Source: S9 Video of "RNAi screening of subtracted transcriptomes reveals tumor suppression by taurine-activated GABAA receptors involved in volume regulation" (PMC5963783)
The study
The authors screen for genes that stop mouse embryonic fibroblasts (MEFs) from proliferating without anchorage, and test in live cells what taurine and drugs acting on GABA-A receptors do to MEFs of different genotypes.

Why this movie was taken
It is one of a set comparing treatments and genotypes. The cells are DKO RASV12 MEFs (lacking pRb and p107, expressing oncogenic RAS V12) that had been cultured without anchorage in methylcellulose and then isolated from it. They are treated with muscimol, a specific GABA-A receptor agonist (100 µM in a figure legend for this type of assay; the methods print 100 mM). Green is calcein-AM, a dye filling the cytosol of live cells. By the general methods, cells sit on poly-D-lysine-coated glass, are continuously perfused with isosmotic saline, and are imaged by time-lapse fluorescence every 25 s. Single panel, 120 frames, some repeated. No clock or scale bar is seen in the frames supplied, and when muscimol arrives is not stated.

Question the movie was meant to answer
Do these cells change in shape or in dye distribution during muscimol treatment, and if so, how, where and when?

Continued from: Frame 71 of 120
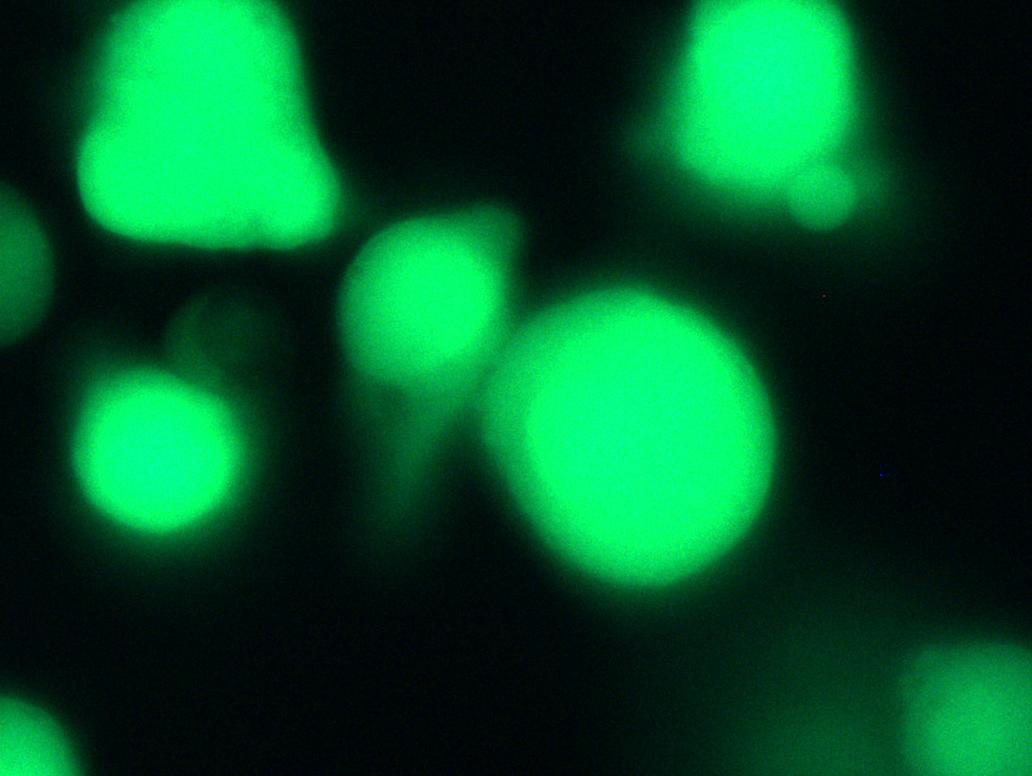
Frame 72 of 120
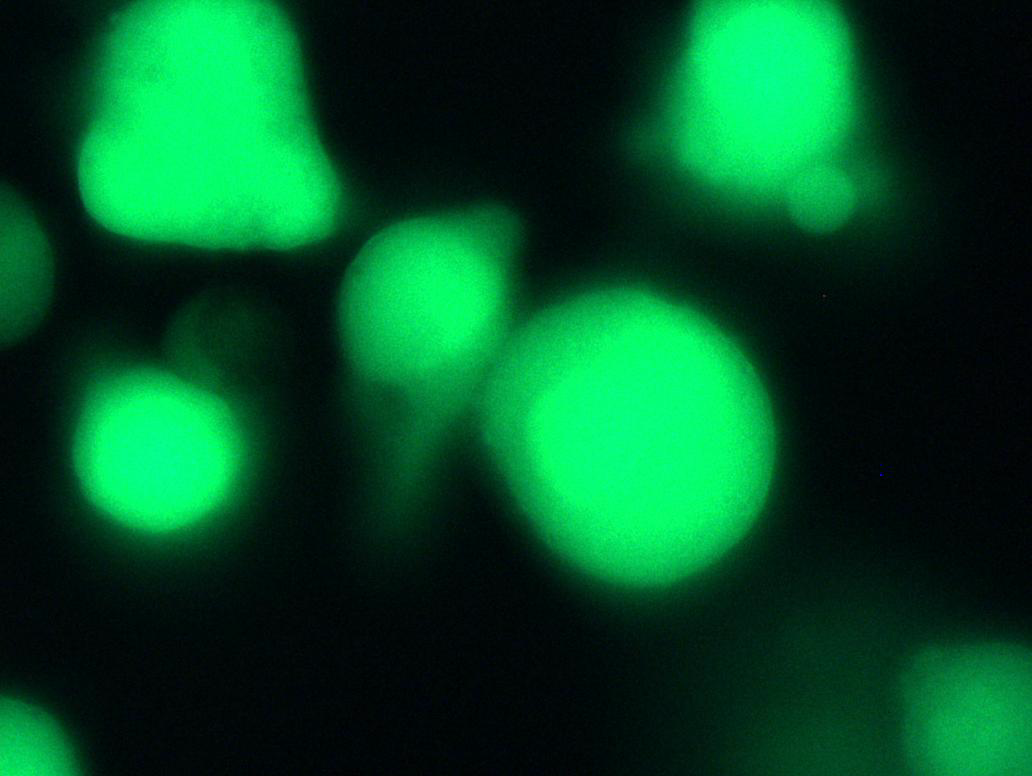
The fibroblasts show no proven change in shape or membrane integrity over this single step. Their outlines stay where they were, including those of the large cell, the central cell with its cap and process, and the bleb on the surviving body, which neither grows nor draws back.

Almost every cell instead dims together, by about 8%, including the leaking round lobe and the bright left-hand body. Separate cells would not dilute or leak by the same proportion in the same instant, so weaker excitation or a shorter exposure is the likeliest cause. As the large cell and the upper-left cell drop partly out of saturation, a dense core stands out from a dimmer rim, and dimmer patches appear inside. These zones are probably thinner cytoplasm or organelle-rich regions that exclude dye, previously hidden by glare.

The out-of-focus cell beside the spread neighbour falls somewhat more than the rest, so its own loss of dye probably continues. This step adds no support for the slow swelling I proposed, or for a muscimol response.

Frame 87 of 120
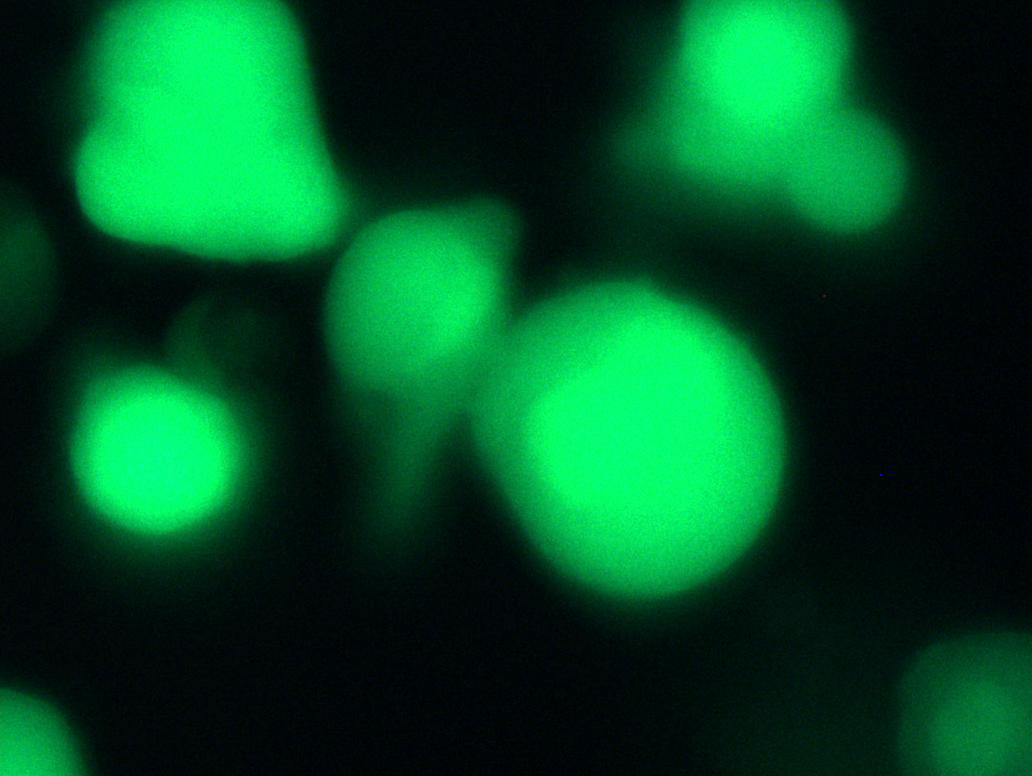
The cell that survived the lobe loss now pushes out a large bleb. The bleb nearly doubles in diameter, roughly a fivefold gain in volume if it is spherical, and it grows unevenly: mid-interval its edge leaps outward within one frame step and takes in the place of a fainter neighbouring bleb, then it expands quickly again. Membrane probably peels from the cortex in bursts, or two blebs merge. Its rim stays crisp and it keeps its calcein, so the membrane is sealed and this is not a focus effect. Cytoplasm is probably flowing through an open neck, since the adjoining body dims by about 15% and its dense core shrinks. The bleb barely changes in brightness as it thickens, which suggests that water is also diluting the dye.

The large cell widens by about 6% and the central cell's free edge moves outward while it dims by about a tenth, as swelling would predict. The left-hand body loses only about 3%, so bleaching is small and the response is uneven; this revives the slow swelling I had doubted.

The cells at the left edge and lower right lose about a third or more of their signal without collapsing, and the out-of-focus cell beside the spread neighbour more than half, probably through leakage or dilution. Chloride and water entry through muscimol-opened receptors would fit, but so would general membrane or cortex failure.

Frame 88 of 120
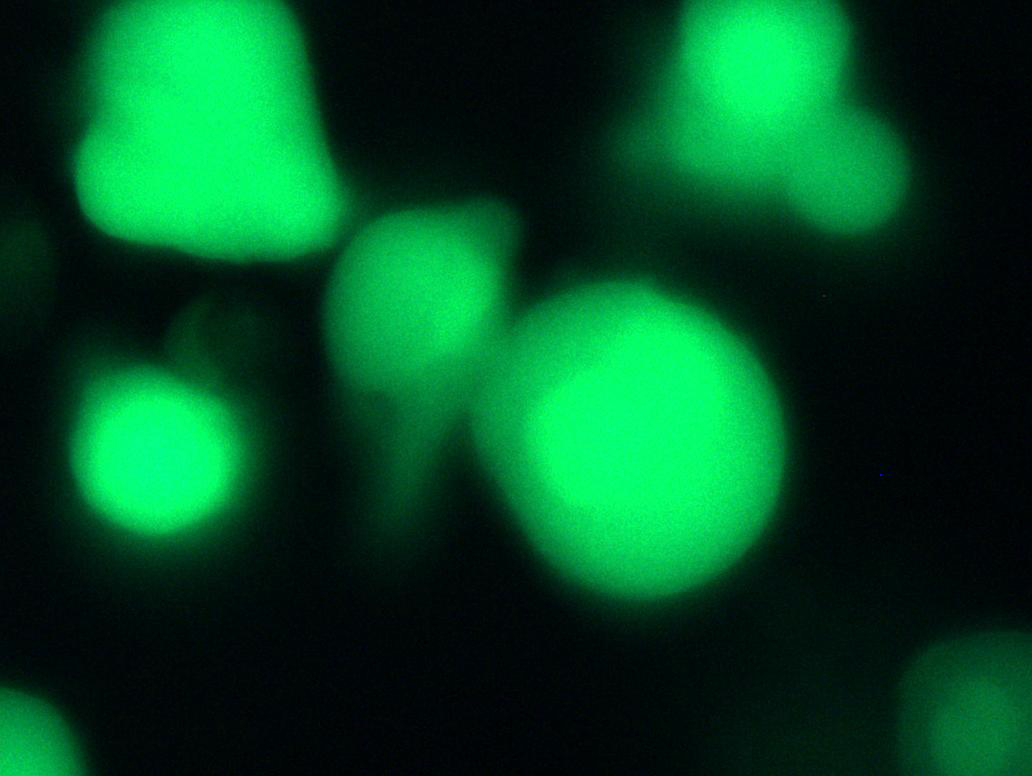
The cell at the left edge abruptly loses about 40% of its remaining calcein in this step. It had already dimmed, but still formed a smooth dome; the dome keeps its outline, now as a much fainter shape. Its neighbours keep their outlines and nearly all their brightness, which argues against a focus jump or weaker illumination, and bleaching would not act on one cell so suddenly. Escape of calcein through a rupture fits best, following slower leakage or dilution by water. Because the outline stays in place, the cell did not collapse or move away, although most of it lies outside the view.

The bleb on the surviving body keeps its dye and grows little after its rapid expansion, and the large and central cells show no further measurable widening. The lower-right cell also keeps its dim outline. Failure is therefore cell by cell rather than synchronous. It would fit the end of gradual swelling, but this cell shows no clear expansion beforehand, and nothing ties its loss specifically to muscimol.

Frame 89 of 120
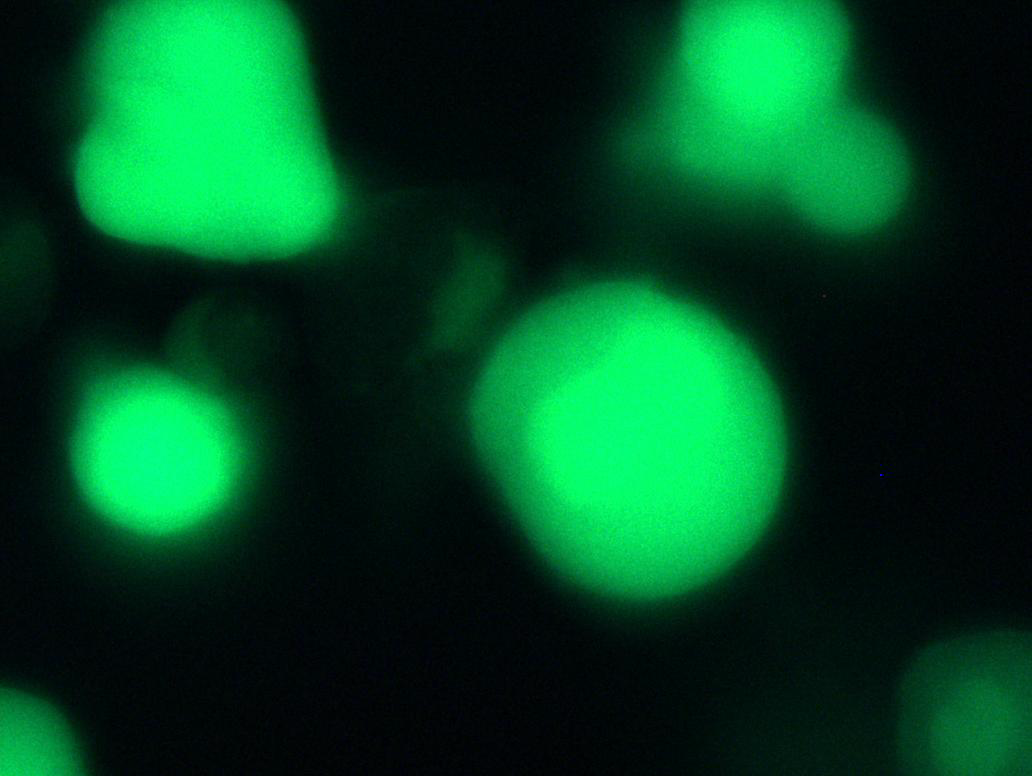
The central cell abruptly loses its membrane barrier: the body, cap and process all empty of calcein within one frame step, leaving a faint elongated patch inside the former body and a barely visible haze around it. The neighbouring cells keep their outlines and brightness, so neither a focus jump nor bleaching explains this. Rupture fits best, with the small soluble dye escaping into the perfusion. Because all three parts empty together, they probably shared one continuous cytoplasm. The remaining patch may be the nucleus or organelles holding residual dye; detachment of most of the cell is less likely but possible.

This cell had gradually widened and dimmed beforehand, so it gives the best case here for swelling followed by lysis. Muscimol-driven chloride and water entry could do this, as could a fragile membrane or light damage. The large cell and the bleb on the surviving body stay sealed, so failure remains cell by cell.

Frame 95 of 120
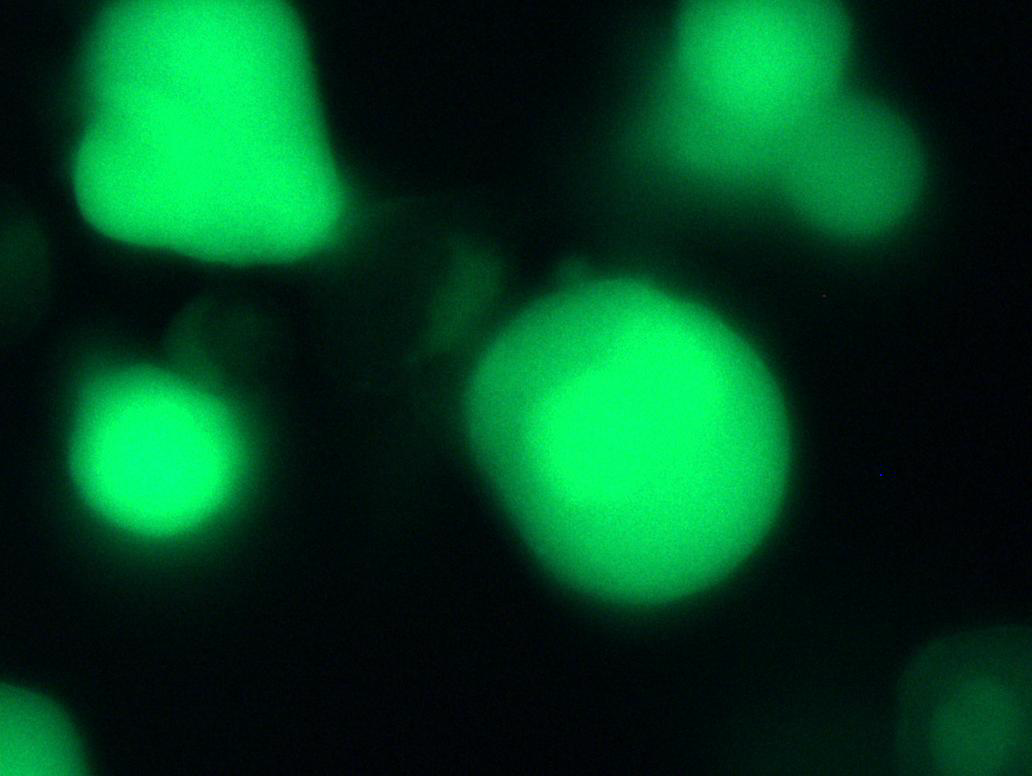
The cell that survived the lobe loss keeps swelling its bleb while losing calcein from both bleb and body. The bleb widens by roughly 10%, much more slowly than in its earlier burst of growth, and its rim softens slightly. Flow from body to bleb would dim one and brighten the other, but both dim steadily together. Water is therefore probably diluting the dye, and the membrane may also be starting to leak, although it has not ruptured.

The large cell widens gradually by about 2–3%, and a small, dim bud stands out at its upper margin, perhaps a new bleb or one revealed by slight defocus. The lower-right cell fades further, whereas the left-hand body stays bright and the same size, which makes uniform bleaching less likely, though saturation could hide some loss.

The central cell's faint remnant persists without refilling, as expected after lysis. Slow, uneven swelling continues, still compatible with muscimol-driven chloride and water entry but not specific to it.

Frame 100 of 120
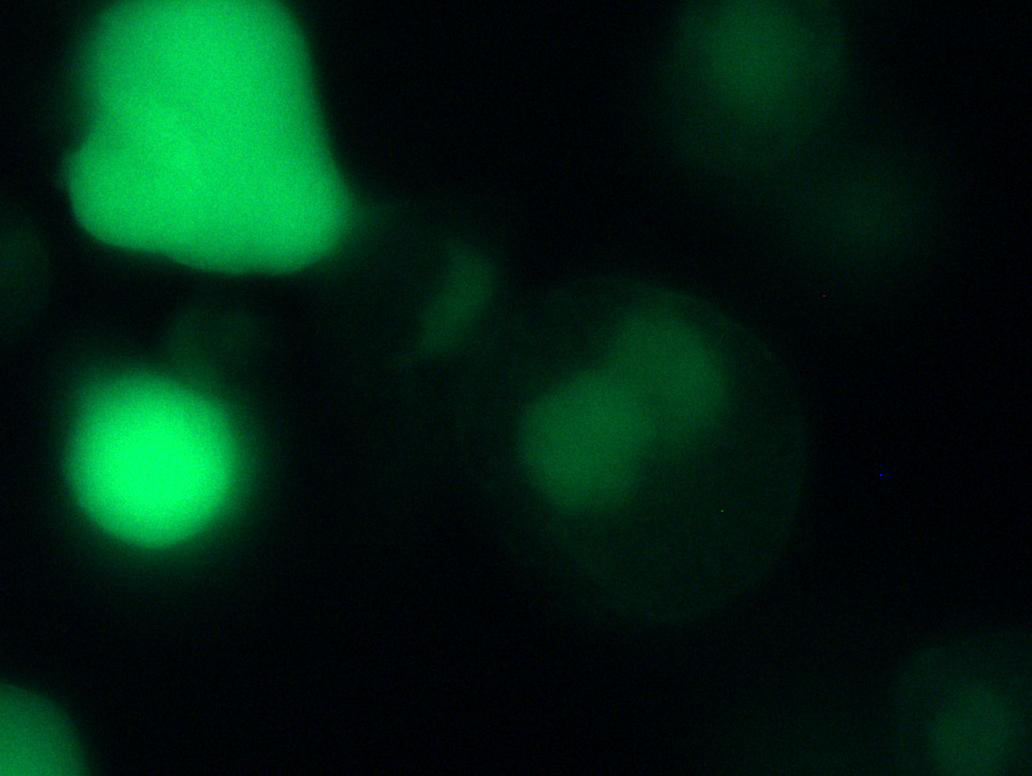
The membrane barrier now fails in two more cells almost together. The cell that survived the lobe loss goes first: its bleb has widened by roughly a further tenth and dimmed more than its neighbours, and then body and bleb empty in the same step, which supports a shared cytoplasm through an open neck. The space around the cells glows faintly in that step and clears by the next, as expected if released dye escapes into the perfusion. The large cell starts to lose dye in the same step and empties in the next, without a late burst of expansion. Its earlier decline probably reflects dilution by water or slow leakage; the brief change of focus cannot explain the final loss, because the neighbours stay bright.

The large cell leaves a faint round shell about as wide as the intact cell, so its membrane became permeable without the cell collapsing or detaching. Two rounded regions inside keep some dye, probably two nuclei or one lobed nucleus; my "saturated core" was therefore probably nuclear at least in part.

The upper-left cell stays sealed. It dims early in the interval, but the emptied remnants dim in the same step, so this is probably a shared optical drop rather than its own leakage; the left-hand body remains bright. Swelling followed by lysis now fits several cells, compatible with muscimol-driven chloride and water entry, though light damage or fragility remains possible.

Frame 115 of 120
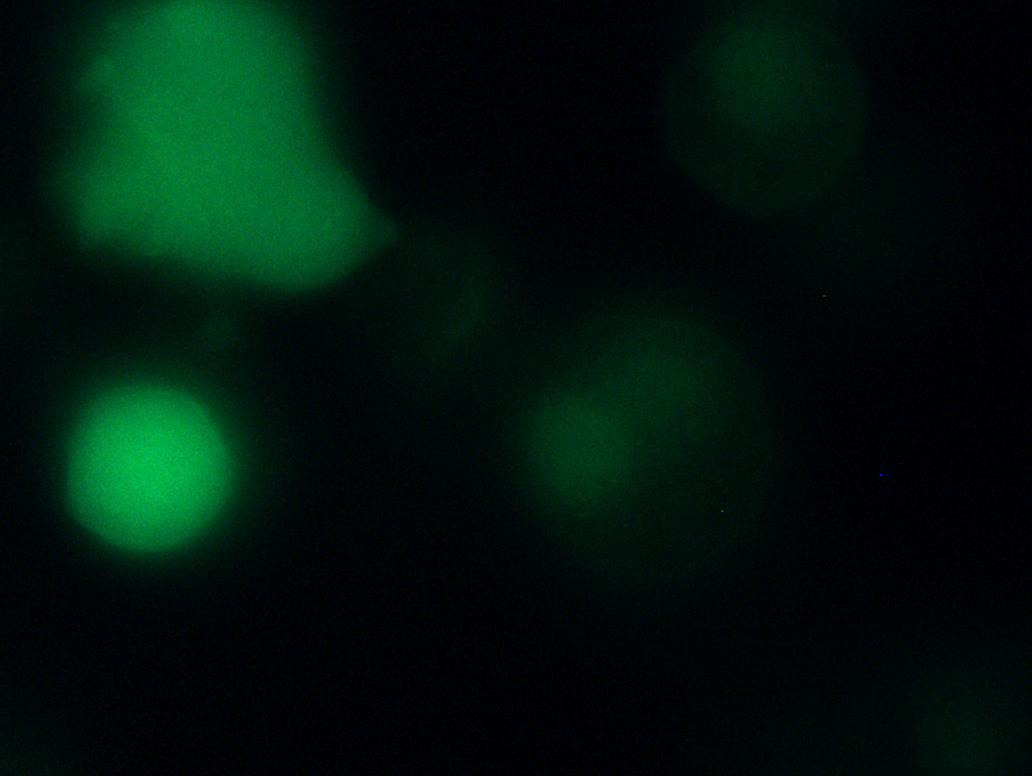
The cell in the lower-left corner loses its calcein, first by leakage and then by a sharper final failure. It dims by roughly 60% over about eight frame steps while its smooth rim stays in place, then loses about half of what remains in one step and almost vanishes. Its neighbours stay far brighter, so this is its own membrane failing, although most of it lies out of view and a focus shift falls just before the last drop.

The last two bright fibroblasts, the upper-left cell and the left-hand body, keep their outlines and probably stay sealed. The upper-left cell dims by roughly 40%, but most of that comes in two late steps in which the left-hand body and the already emptied remnants dim by the same proportion. Separate cells would not leak in unison, so weaker excitation or shorter exposure explains those steps. The slower dimming between is only slightly greater in the upper-left cell than in the remnants, so bleaching may account for it, with a little leakage possible.

Focus shifts midway, exposing the upper-left cell's pointed, probably attached corner and another cell's round shell; neither is proven new growth. The large remnant's apparent narrowing may be focal too. Real dye loss is widespread but staggered, still compatible with muscimol without being specific to it.

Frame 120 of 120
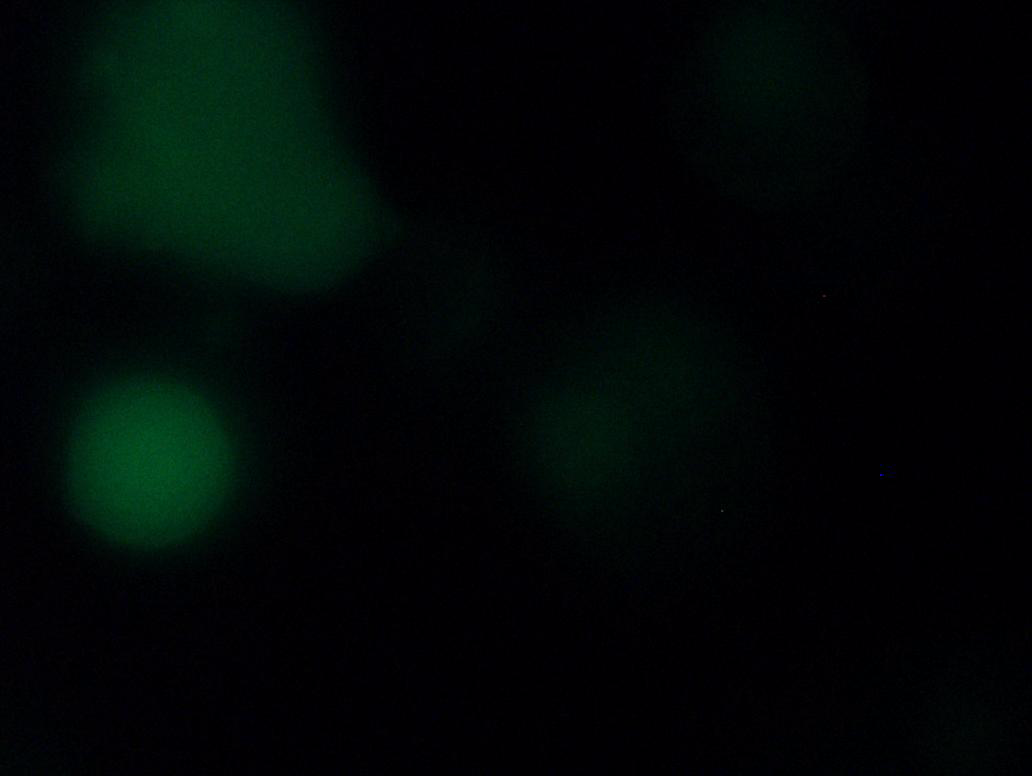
The two remaining filled fibroblasts probably stay sealed to the end: the upper-left cell and the left-hand body keep their outlines and sizes, with no new bleb, swelling or collapse. Both lose about 60% of their signal, mainly in two steps late in the interval, but the already emptied remnants dim in the same steps and by a similar proportion. Separate cells would not be expected to leak in unison, so weaker excitation or shorter exposure, perhaps with bleaching, explains this better than rupture or dilution by water. A brief focus shift accounts for the temporary softening of the upper-left cell's edge.

The staggered, cell-by-cell losses earlier still stand as membrane failure, preceded in some cells by swelling or blebbing. Muscimol-driven chloride and water entry remains a plausible cause, but this movie alone cannot separate it from light damage or fragility.

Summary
These fibroblasts hold calcein only while their membranes stay sealed, so the dye reports integrity and, less directly, water content. Times are nominal (25 s per frame): frames 2–8 and 17–23 are repeats, so the early record holds less time than it seems. For the first 31 frames the cells keep their dye while thin margins remodel and some carry blebs; focus jumps obscure small changes. From frames 32 to 46 one lobe dims by about a fifth, then empties in a single step at frame 47 (19 min). By frame 62 (25 min) a round lobe on the left-hand cell has leaked half its signal. From frame 64 two more cells, one at the left edge and one out of focus at the lower right, lose dye steadily. From frames 72 to 87 (30–36 min) a bleb on one cell nearly doubles in diameter, partly in sudden jumps, while its body dims and the large and central cells widen by several percent. Cells then fail one by one: the left-edge cell at frame 88, the central cell at frame 89 (37 min), the blebbing cell at frame 99 and the large cell by frame 100 (41 min), and a corner cell by frame 110 (45 min). Two cells probably stay sealed to the end (50 min). Water entry stretching a weakly supported membrane would explain this sequence; in other MEFs, hypotonic swelling alone is enough to permeabilize the membrane, through the protein NINJ1 (PMC10657445).

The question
Yes, both shape and dye distribution change; whether muscimol is the cause is not settled here. The clearest shape change is the bleb expansion (frames 72–98). The gradual widening of the large and central cells (about 6% in the large cell, frames 72–87) comes without a focus jump, but slow drift could add to it. The clearest dye changes are abrupt, staggered losses from a lobe (47), the left-edge cell (88), the central cell (89), and the blebbing and large cells (99–100), while neighbours stay bright. The left-hand body loses only about 3% over frames 72–87, so bleaching is small there. Uniform dimming steps at frames 72, 113, 115, 118 and 120, and probably part of the drop at 96–97, affect intact cells and emptied remnants alike and are optical.

The companion movies help. Non-adherent DKO RASV12 cells given taurine (S8) also swell into many spherical blebs and dim, and one bright cell there empties in a single step. Attached DKO cells given muscimol (S3) grow spherical blebs late and dim. Attached DKO RASV12 cells given taurine (S6) and non-adherent cells with p53 knocked down given taurine (S10) show no such widespread ballooning and dye loss over a similar number of frames. Light alone is therefore a less likely cause, although exposure, cell state and drug differ between movies. Muscimol's arrival is unmarked, and no untreated or receptor-blocked non-adherent control was seen, so its causal role remains probable rather than shown.

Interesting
1. Dye loss may map cytoplasmic continuity. The central cell's body, cap and process empty together, as do the blebbing cell's body and bleb, whereas two lobes lose dye beside bodies that keep theirs. Those lobes could be pinched-off fragments or separate cells. Confidence is moderate. Test by photobleaching one part and following dye exchange, with a membrane label.

2. Lysed cells keep faint calcein in rounded regions, two of them in the large cell. These are probably nuclei, and two could mean failed cytokinesis in these cell-cycle-deregulated cells. Confidence is low to moderate. Test with a live DNA stain, and add propidium iodide to time rupture.

3. Failure takes two forms: slow leakage (the left-hand round lobe, and the corner cell before its final drop) and one-step emptying (the first lobe, the central cell). When the blebbing cell empties, the space around it glows for one frame and then clears, as escaping dye would. Slow leakage could reflect small pores and sudden loss a tear, but this is a guess. Test with dextrans of different sizes outside the cells, and with NINJ1 loss or glycine.

4. Failure is uneven: the upper-left cell and left-hand body outlast their neighbours. Receptor number, chloride gradient, volume regulation or cortex strength could differ; so could light sensitivity. The difference is clear but its cause is a guess. Test by chloride imaging and receptor staining of the same cells, with picrotoxin, no-muscimol and low-light controls.

